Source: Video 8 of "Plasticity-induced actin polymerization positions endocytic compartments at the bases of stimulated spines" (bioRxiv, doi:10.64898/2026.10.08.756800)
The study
The authors stimulate single dendritic spines of cultured rat hippocampal neurons and track endosomes and lysosomes in the dendrite, asking how these compartments behave around a spine undergoing structural plasticity and whether F-actin matters.

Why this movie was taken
It is the Rab7 example from a set covering four compartment markers in neurons also expressing Tractin, an F-actin reporter (not visible in the frames shown). White puncta are Rab7-mEmerald, marking late endosomes. Left (Pre) is before and right (Post) after stimulation of the same dendrite. The blue circle is the site where a 405 nm laser uncaged MNI-glutamate (0.5 Hz, 2 min), about 1 µm from the target spine head. The white line, unexplained in the legend, appears to outline the dendrite. Spinning disk confocal or widefield (not specified which). Scale bar 5 µm. Each panel has its own clock in seconds; in the last frame supplied Pre reads 15.80 s while Post still reads 0.00 s, so the panels may play in turn.

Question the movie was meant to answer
How do Rab7 endosomes move and where are they in the dendrite before and after stimulation of one spine?

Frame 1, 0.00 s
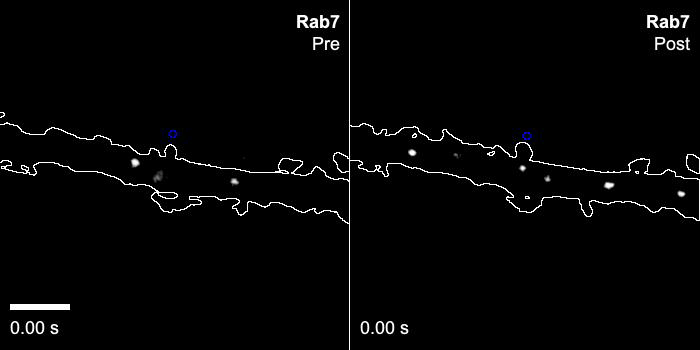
This is a stretch of hippocampal dendrite bearing small spines, the protrusions that receive excitatory synapses. Late endosomes, marked by Rab7, carry internalised membrane and receptors toward lysosomal degradation. In other work, Rab7 recruits effectors that link these compartments to dynein and kinesin, and dendritic microtubules of mixed polarity allow runs in both directions (PMC10035078), while lysosomes often stall at actin-rich patches, many at spine bases (PMC6669925). Glutamate uncaged beside one spine should open its NMDA receptors, and the resulting calcium entry can drive actin assembly and spine enlargement. The experiment asks whether this local event changes where late endosomes travel or stop in the shaft below.

Before stimulation, the dendrite holds few Rab7 compartments: two bright ones, about 3 and 5 µm from the target spine on opposite sides, and a dimmer, irregular one in the shaft near its base, perhaps a loose cluster or an endosome out of focus. None lies in the spine head. In the first post-stimulation image, the outlined target spine is broader (about 1.4 against 1.0 µm), consistent with structural plasticity, although an outline drawn from the actin reporter could also widen as actin accumulates. The shaft now holds six late endosomes, four bright and two dimmer, including one directly beneath the spine. Their arrangement has changed between recordings, but ordinary traffic could do this. Single images cannot show motion or capture at the spine.

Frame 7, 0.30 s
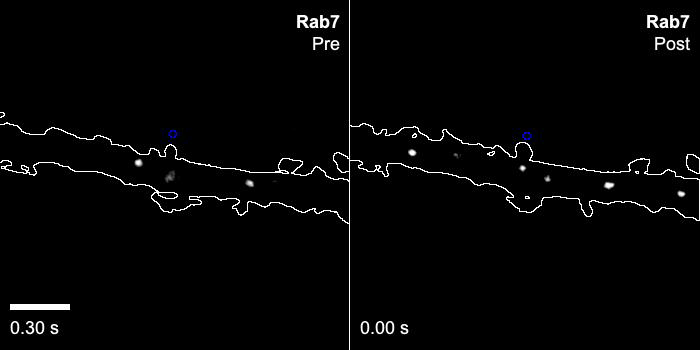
Before any stimulation, late endosomes are already running along the shaft, all in the same direction but at different speeds. The bright one beyond the target spine moves about 1.3 µm farther away in fairly even steps, roughly 4 µm/s. The dim one travels about 1 µm to a position directly below the spine. The third creeps only about 0.3 µm toward it. Unequal displacements argue against simple drift of the whole dendrite. The steady run probably reflects microtubule motors, though it is fast for kinesin or dynein. Since microtubule polarity and the direction of the soma are not shown, the motor cannot be named.

The dim compartment breaks into faint specks and then brightens again as it moves, more consistent with changing focus than with fragmentation. Its arrival shows that ordinary traffic can place an endosome under this spine, so the one seen there after stimulation is not evidence of capture. The post-stimulation recording has not yet started playing.

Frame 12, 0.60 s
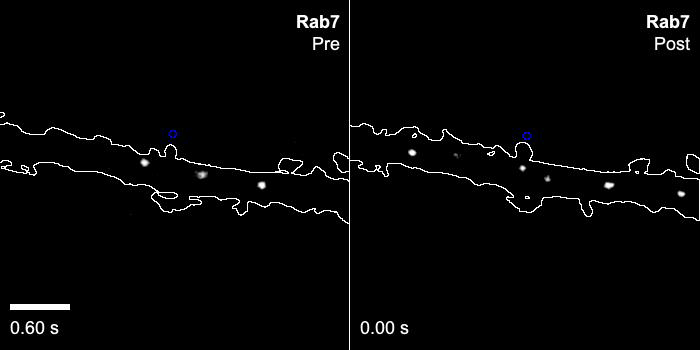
The late endosome that had reached the base of the unstimulated spine passes straight through, so this site was not a stopping point for it. It travels about 2.6 µm along the shaft without pausing, which provides a baseline for judging any later retention. It dims and re-brightens on the way, again consistent with a changing depth in the shaft.

The bright endosome ahead of it now moves unevenly: it nearly stalls, then advances about 0.7 µm in a single step. The trailing one starts almost from rest and creeps about 0.5 µm toward the spine. All three still head the same way but speed up at different times, as expected if each engages its own motors and meets its own obstacles.

By the displayed clock, the middle endosome averages nearly 9 µm/s, far above the 1.2 µm/s or so of dynein-dynactin in HeLa cells (PMC13016606). The clock advances 0.05 s per image, which matches the 20 Hz used for vesicle tracking in earlier, closely related work (PMC11326776), so nothing here suggests it is wrong, though it cannot be checked independently. How a late endosome reaches such speed is unexplained; the relative motions are safer than the absolute values.

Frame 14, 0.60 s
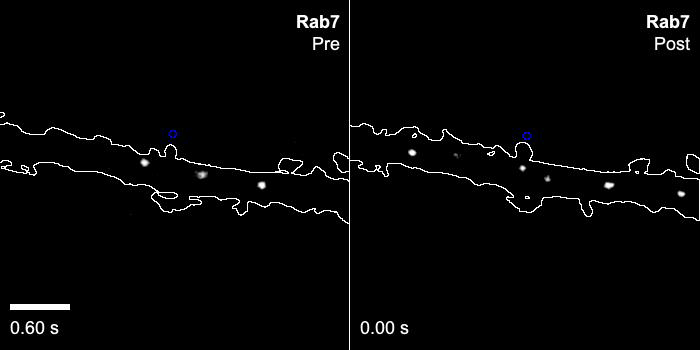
No dendritic time passes here: the clock stays at 0.60 s and the three late endosomes keep the same positions. This is a repeated image, so their stillness is not a pause and says nothing about motors disengaging or actin holding them.

The arrangement is still a useful reference for the unstimulated dendrite. The trailing endosome lies about 2 µm short of the target spine, the middle one is about 2.6 µm past it, and the leading one is more than 7 µm beyond. The shaft directly beneath the spine is therefore empty of detectable Rab7 compartments, so occupancy there is transient at baseline. The trailing endosome is the next that could reach this site, and whether it stops or passes through would be a second test of baseline behaviour. The post-stimulation recording remains at its first image, so retention after glutamate still cannot be judged.

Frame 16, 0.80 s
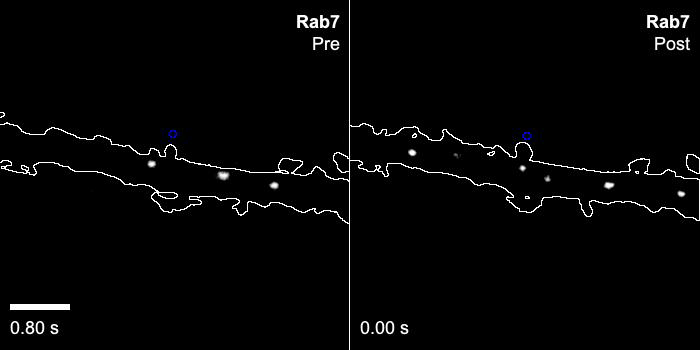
All three late endosomes keep running the same way along the unstimulated shaft, each at its own pace. The middle one is fastest, covering about 1.75 µm and slightly lengthening its step, so passing the spine was followed by sustained transport rather than a stop farther along. It has also become as bright as its neighbours, as expected if it came back into focus, but it stays broader, about 1 µm across against 0.8 µm. It could be one larger endosome or a tight cluster travelling together; it is not dispersing.

The leading endosome, which had been stalling and jumping, now moves in both steps, about 1 µm in all, but the middle one still gains on it. The trailing one advances about 0.6 µm, to roughly 1.6 µm short of the spine, without visibly speeding up or stopping. Such differences probably reflect separate motor teams and local drag. Because the outline looks fixed, a small shared movement of the dendrite could still contribute. The site beneath the spine remains empty.

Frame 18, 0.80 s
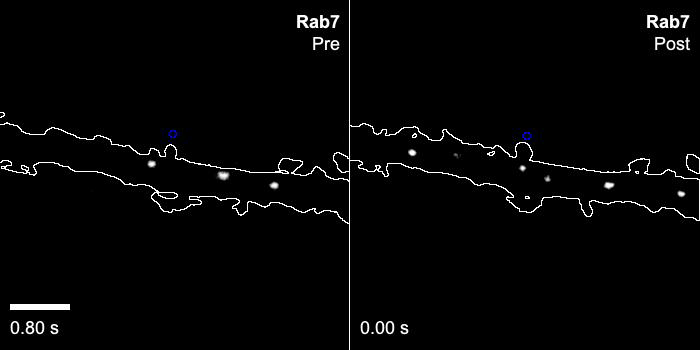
The dendrite has not advanced in time: the clock is still at 0.80 s and every Rab7 compartment keeps its position, so this is a repeated image. As with the earlier repeat, the stillness tells us nothing about motors letting go or actin holding the late endosomes.

In the unstimulated shaft, the trailing endosome is still about 1.6 µm short of the target spine, while the middle and leading ones lie roughly 4.3 and 8.6 µm beyond it. The two endosomes past the spine are therefore about 4 µm apart, closer than at 0.60 s, which reflects the middle one's faster run. The spine base remains clear of detectable Rab7 compartments. The open question is still whether the trailing endosome stops there or passes through as the middle one did. The post-stimulation recording is still at its first image, so it cannot yet show any change in transport.

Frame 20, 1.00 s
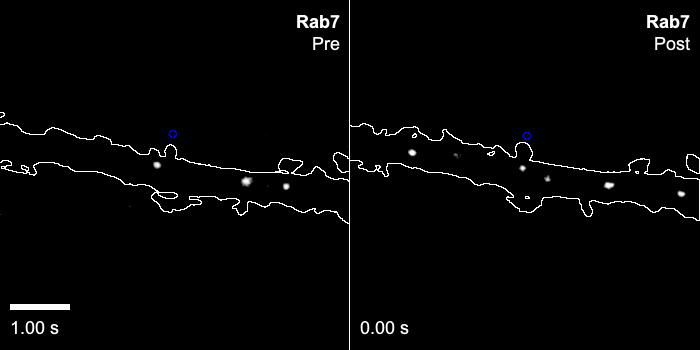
The middle late endosome keeps up its run along the unstimulated shaft, advancing about 1 µm in each of two nearly equal steps to lie roughly 6 µm past the target spine. This regularity favours processive motor transport along a microtubule over random wandering. Its Rab7 signal remains broader than its neighbours' and now has a lobed edge, so a cluster travelling together is possible, as is one larger compartment slightly out of focus.

The leading endosome moves about 0.3 µm, then 0.7 µm, and the gap between the two narrows to about 3.3 µm.

The trailing endosome does the opposite, moving about 0.4 µm and then only 0.1 µm, and sits beside a small neighbouring protrusion about 1.1 µm short of the target spine. One short step is not a pause; motor detachment or local drag could explain it. Because this slowing precedes glutamate, similar slowing after stimulation would not by itself indicate a response.

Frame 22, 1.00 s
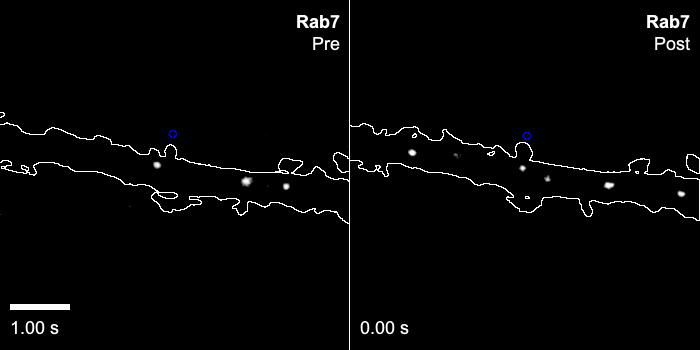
The dendrite has not moved on in time: the clock still reads 1.00 s and all three late endosomes hold their positions, so this is another repeated image. The trailing endosome's apparent rest beside the small neighbouring protrusion therefore cannot be added to its last short step as evidence of a pause or of tethering by actin.

In this unstimulated shaft, the trailing endosome remains about 1.1 µm short of the target spine, while the middle and leading ones lie roughly 6 and 9.5 µm beyond it. The gap between the trailing and middle endosomes has grown from about 6 µm at 0.80 s to more than 7 µm. Late endosomes in the same shaft thus differ widely in mobility before any glutamate arrives, probably because each has its own motor engagement and local drag. The post-stimulation recording is still at its first image.

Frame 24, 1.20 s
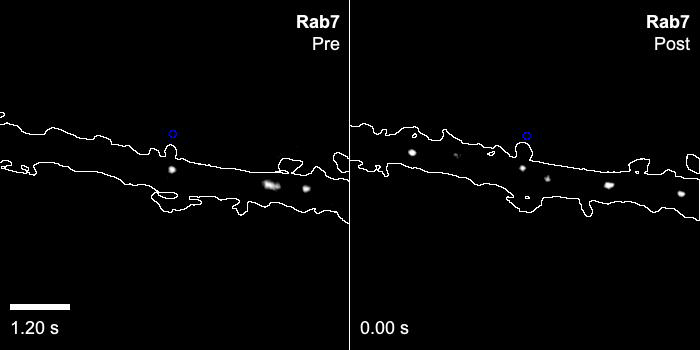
The trailing late endosome regains speed and arrives directly beneath the unstimulated spine, so its brief slowing beside the neighbouring protrusion was not an arrest. It advances about 0.5 µm, then 0.8 µm. This is the second Rab7 compartment to reach the site without glutamate, which strengthens the baseline: presence there after stimulation would not show capture. Whether this one stops is not yet known.

The middle and leading endosomes also lengthen their second step, to roughly 1.2 and 0.95 µm. All three gain about 0.25-0.3 µm, so a shared shift of the dendrite may add to motor-driven movement. Drift alone still cannot explain the narrowing gap between the front two, now about 2.9 µm.

The middle compartment stretches along the shaft to about 1.5 µm and looks lobed. That favours a cluster spreading along its track, although membrane tubulation by motors or blur from fast movement could look similar. Separation has not been seen.

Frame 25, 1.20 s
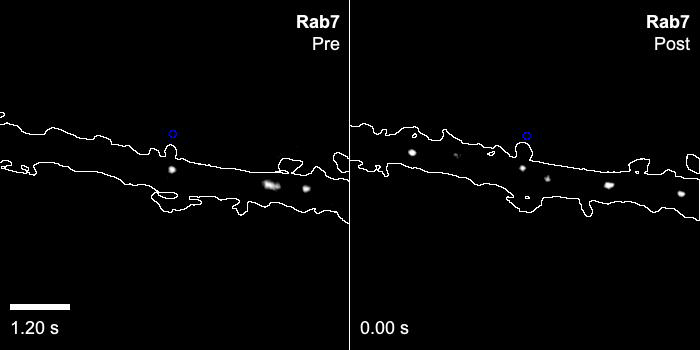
The dendrite has not advanced in time: the clock is still at 1.20 s and all three Rab7 compartments hold the same positions. This is another repeated image, so the late endosome's stillness beneath the target spine is not a stop there, and says nothing about actin or motor release.

The image does offer a close match between the two conditions. In the unstimulated dendrite, this endosome sits in the shaft just under 1 µm below the spine's base, outside the neck and head. The first post-stimulation image has a late endosome in nearly the same place, so position alone cannot separate a passing compartment from a retained one; only how long each stays can. The middle and leading compartments lie roughly 8 and 11 µm past the spine. The next new image can begin to test whether the endosome below the spine pauses or passes through.

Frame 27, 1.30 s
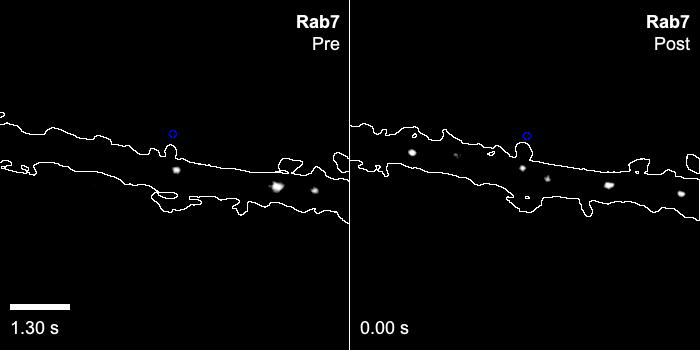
The late endosome beneath the unstimulated spine does not stop on arrival: it moves about 0.4 µm farther along the shaft and now lies just past the spine's midline. Its step is about half the previous 0.8 µm, so it has slowed, but one short step is weak evidence of a pause, and it regained speed after a similar slowing beside the neighbouring protrusion. It has not yet clearly left the site.

The middle compartment gathers into a compact, brighter body with a short tail behind, as its rear advances more than its front. It has not split, so the earlier stretch was reversible. Clustered endosomes drawing together, a retracting tubule or reduced motion blur could all explain this.

The leading endosome dims but moves about 0.7 µm, against 0.5 µm for the middle one, so their gap reopens slightly to about 3.1 µm. All three still move the same way, so some shared dendritic drift remains possible.

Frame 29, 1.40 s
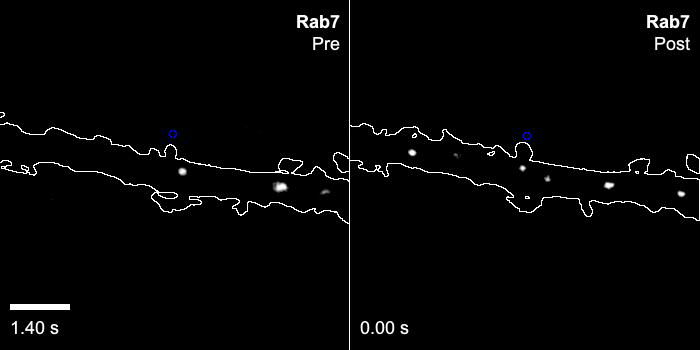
The late endosome beneath the unstimulated spine keeps going, so its last short step was not the start of a stop. It moves about 0.5 µm, slightly more than before, and now lies about 1 µm past the spine's midline, just beyond its base. This is the second Rab7 compartment to pass this site without being held, so the baseline here looks like transit, although two passages are a small sample.

The other two diverge. The middle compartment advances only about 0.25 µm, its smallest recent step, and stays broad and lobed, as a cluster might if its members do not move as one. The leading endosome moves about 0.85 µm while dimming and elongating, probably through changing focus or motion blur, and the gap between them widens to about 3.7 µm. Any shared dendritic drift along the shaft can explain at most the smallest of these steps, so independent motor-driven movement remains the better reading.

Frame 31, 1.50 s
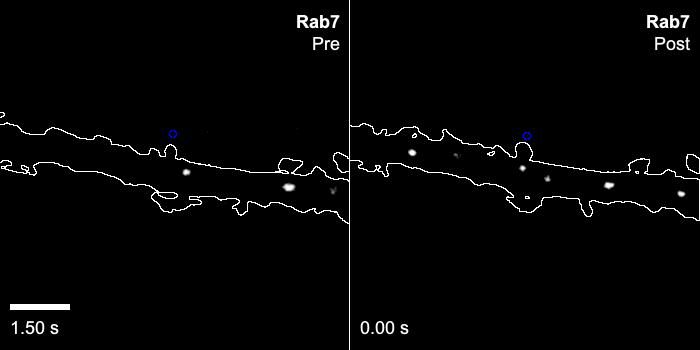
The middle late endosome recovers from its near-stall, advancing about 0.7 µm after only 0.25 µm in the previous step. A brief loss of motor engagement or a local obstacle, then renewed pulling, would explain this without any stimulus. Its Rab7 signal also becomes compact again. It was broader after the small step and tighter after the larger one, so motion blur is a poor explanation here; a cluster regrouping or a change of focus fits better.

The trailing endosome keeps leaving the unstimulated spine but more slowly, moving about 0.3 µm to lie roughly 1.3 µm past its midline. This site is again free of detectable Rab7 compartments, although slow movement nearby means that transit is not always brisk.

The leading endosome moves about 0.65 µm, so its gap to the middle one stays near 3.7 µm. It fades into a faint forked shape, more likely a loss of focus than fragmentation.

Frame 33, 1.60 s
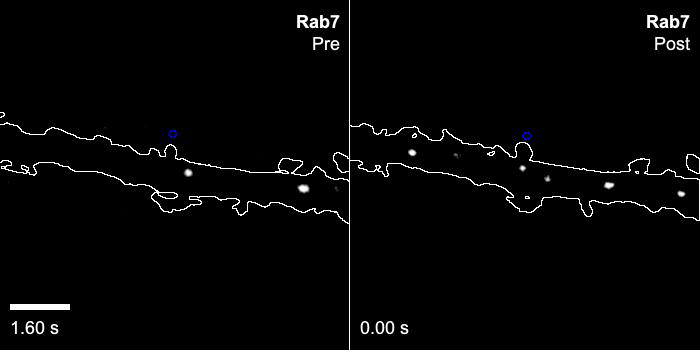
The middle late endosome accelerates while the other two slow. After steps of about 0.25 and then 0.7 µm it now advances about 1.2 µm, so its earlier near-stall was brief and gave way to a full-speed run, as expected if motors re-engaged or an obstacle was cleared. Its Rab7 signal stays compact even in this long step, which again argues against motion blur as the cause of its earlier broad shapes.

The trailing endosome moves only about 0.15-0.2 µm and lies roughly 1.5 µm past the unstimulated spine's midline. Its steps have mostly shortened since it arrived beneath the spine, so it may be settling into a pause close to the site without glutamate. This small step also limits any shared dendritic drift to about that size.

The leading endosome appears to advance about 0.3 µm, but it has nearly faded, probably out of focus, so its position is uncertain. The gap between the front two narrows to about 2.8 µm.

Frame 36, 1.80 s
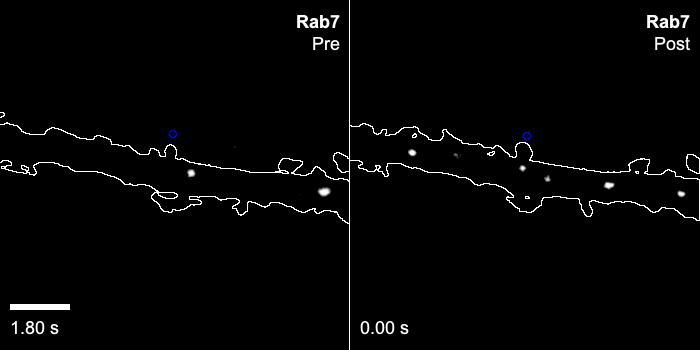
The two late endosomes still visible are now in different transport states in the same unstimulated shaft. The one that passed the target spine moves only about 0.13 µm in each of two steps, to lie about 1.7 µm past the spine's midline. Three short steps in a row make sustained slowing more convincing than before, though it is still moving forward. Weaker motor engagement, local drag or residual dendritic drift could each explain this, and none requires glutamate. Whether it counts as pausing depends on the clock: taken literally, this is still about 1.3 µm/s, an ordinary motor speed.

The middle compartment covers about 0.8 and then 0.95 µm, its Rab7 signal staying compact, as expected of sustained motor-driven transport. It now lies more than 11 µm ahead of the slow one.

The leading endosome is no longer detectable. It had already faded about 1 µm from the imaged edge, so it probably left focus or the field; degradation or loss of Rab7 cannot be inferred.

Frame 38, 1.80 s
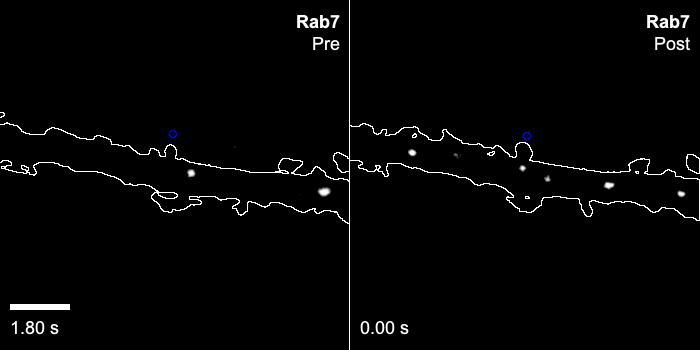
The dendrite has not advanced in time: the clock is still at 1.80 s and both remaining late endosomes hold their positions. This is a repeated image, so it adds no evidence that the slow one past the target spine has paused or been tethered.

The slow endosome lies about 1.7 µm past the unstimulated spine's midline. The first post-stimulation image has a dim Rab7 compartment at nearly the same distance, so a position just beyond the spine is also not specific to glutamate. The two need not be the same endosome, since separate recordings cannot be linked by position.

No Rab7 compartment is detectable in the shaft behind the slow one, so the next arrival at the spine would have to enter the field, come into focus, or be this endosome reversing. The middle one is about 2 µm from the imaged edge and may soon leave view.

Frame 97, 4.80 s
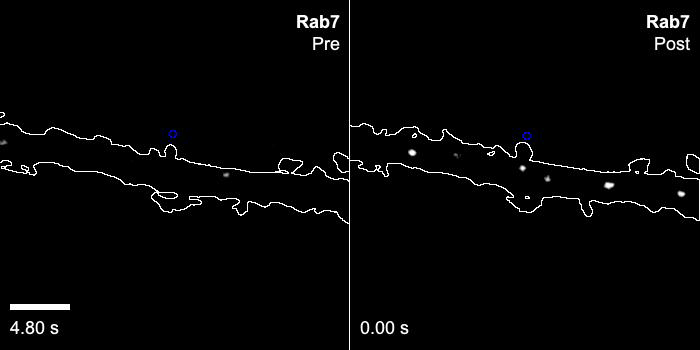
The slow late endosome creeps on in the same direction, then suddenly speeds up. It covers about 2.9 µm in 3 s, alternating stretches at about 1.1-1.2 µm/s with near-stalls at 2.3-3.0 s and 3.6-4.0 s, when it gains only about 0.25 and 0.15 µm. The first near-stall lies 2.4-2.6 µm past the target spine's midline and lasts about 0.7 s, so brief pausing near a spine occurs without glutamate. From about 4.60 s it bursts forward nearly 1 µm in 0.2 s, close to 5 µm/s, ending about 4.6 µm past the spine. A switch from weak or drag-limited pulling to stronger motor engagement would explain this; lasting tethering would not. Its Rab7 signal dims during the burst, probably through changing focus.

The middle compartment runs almost to the edge of the imaged dendrite by 1.90 s and is reduced to faint specks there at 2.00 s, so it most likely left the field rather than losing Rab7.

At 4.70 s a Rab7 compartment appears at the opposite edge, about 14 µm short of the spine, and has dimmed by 4.80 s. It has barely entered, so its direction is uncertain. No Rab7 compartment is seen at the spine base after the slow one moved on.

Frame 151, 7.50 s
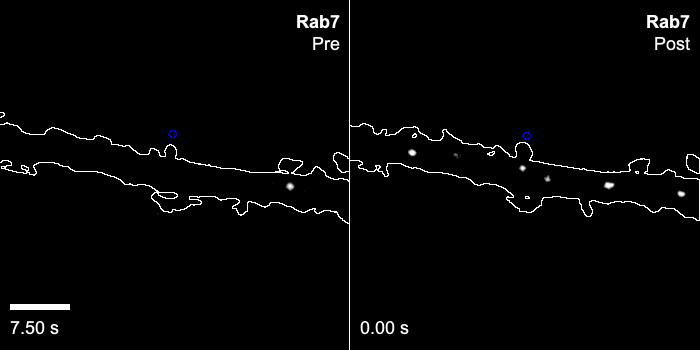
The remaining late endosome carries its burst on along the unstimulated shaft and then advances in stops and starts. It covers about 2.3 µm in the first 0.5 s (nearly 5 µm/s), almost stops from 5.30 to 5.70 s, and then alternates slow stretches of 0.5-1 µm/s with short runs of roughly 2-3 µm/s, ending nearly 10 µm past the target spine. It can be followed in continuous steps throughout, with no second compartment beside it, so this is one endosome whose transport switches rather than one replacing another. Repeated gain and loss of motor pull, or local obstacles on the track, would explain the rhythm. It brightens sharply during the burst, probably by coming back into focus. Its Rab7 signal is elongated when the burst ends, then rounder, with no splitting.

It is now beneath another spine-like protrusion and was in one of its faster runs on arrival, so nearing such a protrusion does not in itself slow an endosome.

The faint compartment at the opposite edge is gone by 5.20 s and not seen again, probably having slipped out of focus or back out of the field. The target spine's base stays empty in every image.

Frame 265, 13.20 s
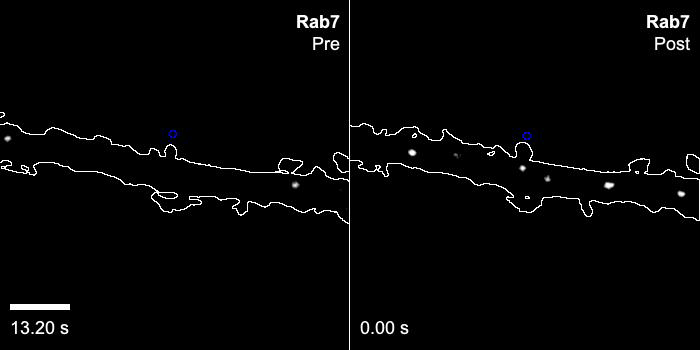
The remaining late endosome now makes a real stop in unstimulated dendrite. It advances about 0.4 µm by 7.70 s, then stays within roughly 0.15 µm of one place until 13.20 s, about 10 µm past the target spine and in the shaft beneath the other spine-like protrusion. Motors may have detached or reached a balanced tug-of-war, or actin near the protrusion may be holding it, as lysosomes elsewhere often stall at actin patches near spine bases (PMC6669925). Actin is not visible here, and one stop could fall there by chance. Either way, a pause of more than 5 s beneath a protrusion needs no uncaged glutamate, so retention after stimulation must be judged against such baseline stops.

At 13.00-13.20 s another bright late endosome enters from the opposite edge and moves inward, toward the target spine, to lie about 13.5 µm short of it. It therefore starts out in the same direction as the earlier ones. The target spine's base remains clear.

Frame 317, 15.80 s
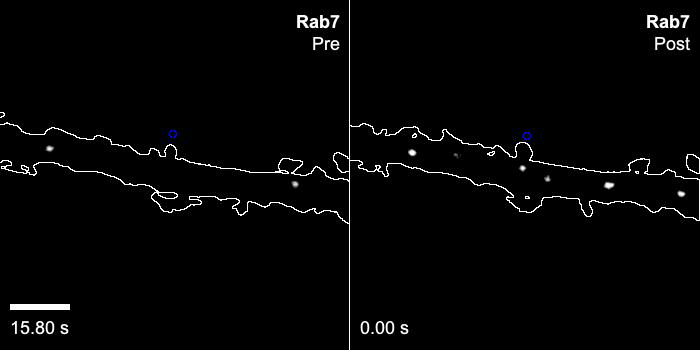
The newcomer keeps travelling toward the target spine, in clear runs and stops. This late endosome covers about 3.5 µm in 2.6 s and now lies roughly 10 µm short of the spine. It moves about 1 µm in the first 0.3 s, pauses within about 0.2 µm until 14.30 s, runs about 1.8 µm in 0.6-0.7 s, pauses again within 0.1 µm from 15.00 s to about 15.60 s, then jumps 0.6 µm in 0.2 s. It runs at roughly 3 µm/s without reversing, and each pause lasts well under a second, so it probably loses and regains motor pull, or meets local obstacles, on a microtubule track.

Meanwhile the endosome beneath the other spine-like protrusion remains in place, extending its stop to about 8 s. It also serves as an internal reference: bulk drift of the dendrite cannot explain the newcomer's run, so transport and arrest coexist in this unstimulated shaft. A lasting local hold, by actin or otherwise, becomes more plausible, but motor detachment would look the same. The target spine's base is still clear of Rab7 compartments.

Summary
Late endosomes carry cargo toward lysosomal degradation; in other work, Rab7 effectors link them to dynein and kinesin on microtubules (PMC10035078). In the unstimulated dendrite, three Rab7 compartments ran the same way at different, uneven speeds from 0 to 1.80 s. Two passed beneath the target spine, near 0.30 and 1.20 s, without a clear stop. The leading one faded near the imaged edge and the middle one reached it by 2.00 s. The third crept on with brief near-stalls, burst forward at nearly 5 µm/s around 4.6-5.3 s, and stopped at about 7.7 s beneath another spine-like protrusion, where it stayed. A newcomer then approached in runs and pauses. Independent starts and stops suggest local control of motors, drag or tethering. Early speeds of about 9 µm/s or more are unusually high. The clock gives no sign of error, since it matches the 20 Hz imaging of related work (PMC11326776), but it cannot be checked independently.

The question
Before stimulation, late endosomes stay in the shaft, move mostly one way, and pass the target spine (0-1.80 s); its base then stays clear through the end of that recording (19.95 s), with one stop about 10 µm away and the newcomer still over 4 µm short of the spine and fading. After stimulation, the first image holds six Rab7 compartments, beneath and around a spine whose outline is broader. The three farthest from the spine run out of view within about 1.2 s. The three nearest, directly beneath it, about 2 µm past it and about 5.5 µm before it, stay put for the full 20 s; the one beneath it shifts by less than 0.2 µm. No other endosome is seen to arrive. A site that endosomes crossed in under a second is thus occupied throughout, consistent with reduced transport near the stimulated spine while distant transport persists. How they came to rest was not recorded, a baseline stop also lasted over 12 s, and this is one dendrite. Actin is not visible, so its role is untested here.

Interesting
1. Before stimulation, all four endosomes whose direction was clear moved the same way; afterwards one ran the opposite way, about 5 µm in 1.2 s, while two kept the first direction. Both directions are therefore available in this dendrite, as in other dendrites, where Rab7 compartments move about equally each way (PMC10035078). The early one-way traffic may be chance. Longer recordings with the soma located, EB3 comets for microtubule polarity, and acute dynein or kinesin inhibition would test it.

2. Arrest occurred beneath an unstimulated protrusion while another endosome ran, and beneath the stimulated spine while distant ones ran. Local actin could explain both, since lysosomes stall at actin patches near spine bases (PMC6669925), but motor detachment or chance could too. I am confident of the stops, not their cause. Mapping many stops against Tractin, with and without latrunculin, would help.

3. The middle compartment spread and then compacted without splitting (1.20-1.50 s). It could be a cluster travelling together or a tubulating endosome; changing focus remains possible. Confidence is low. Fast volumetric super-resolution with a second membrane label would distinguish these.

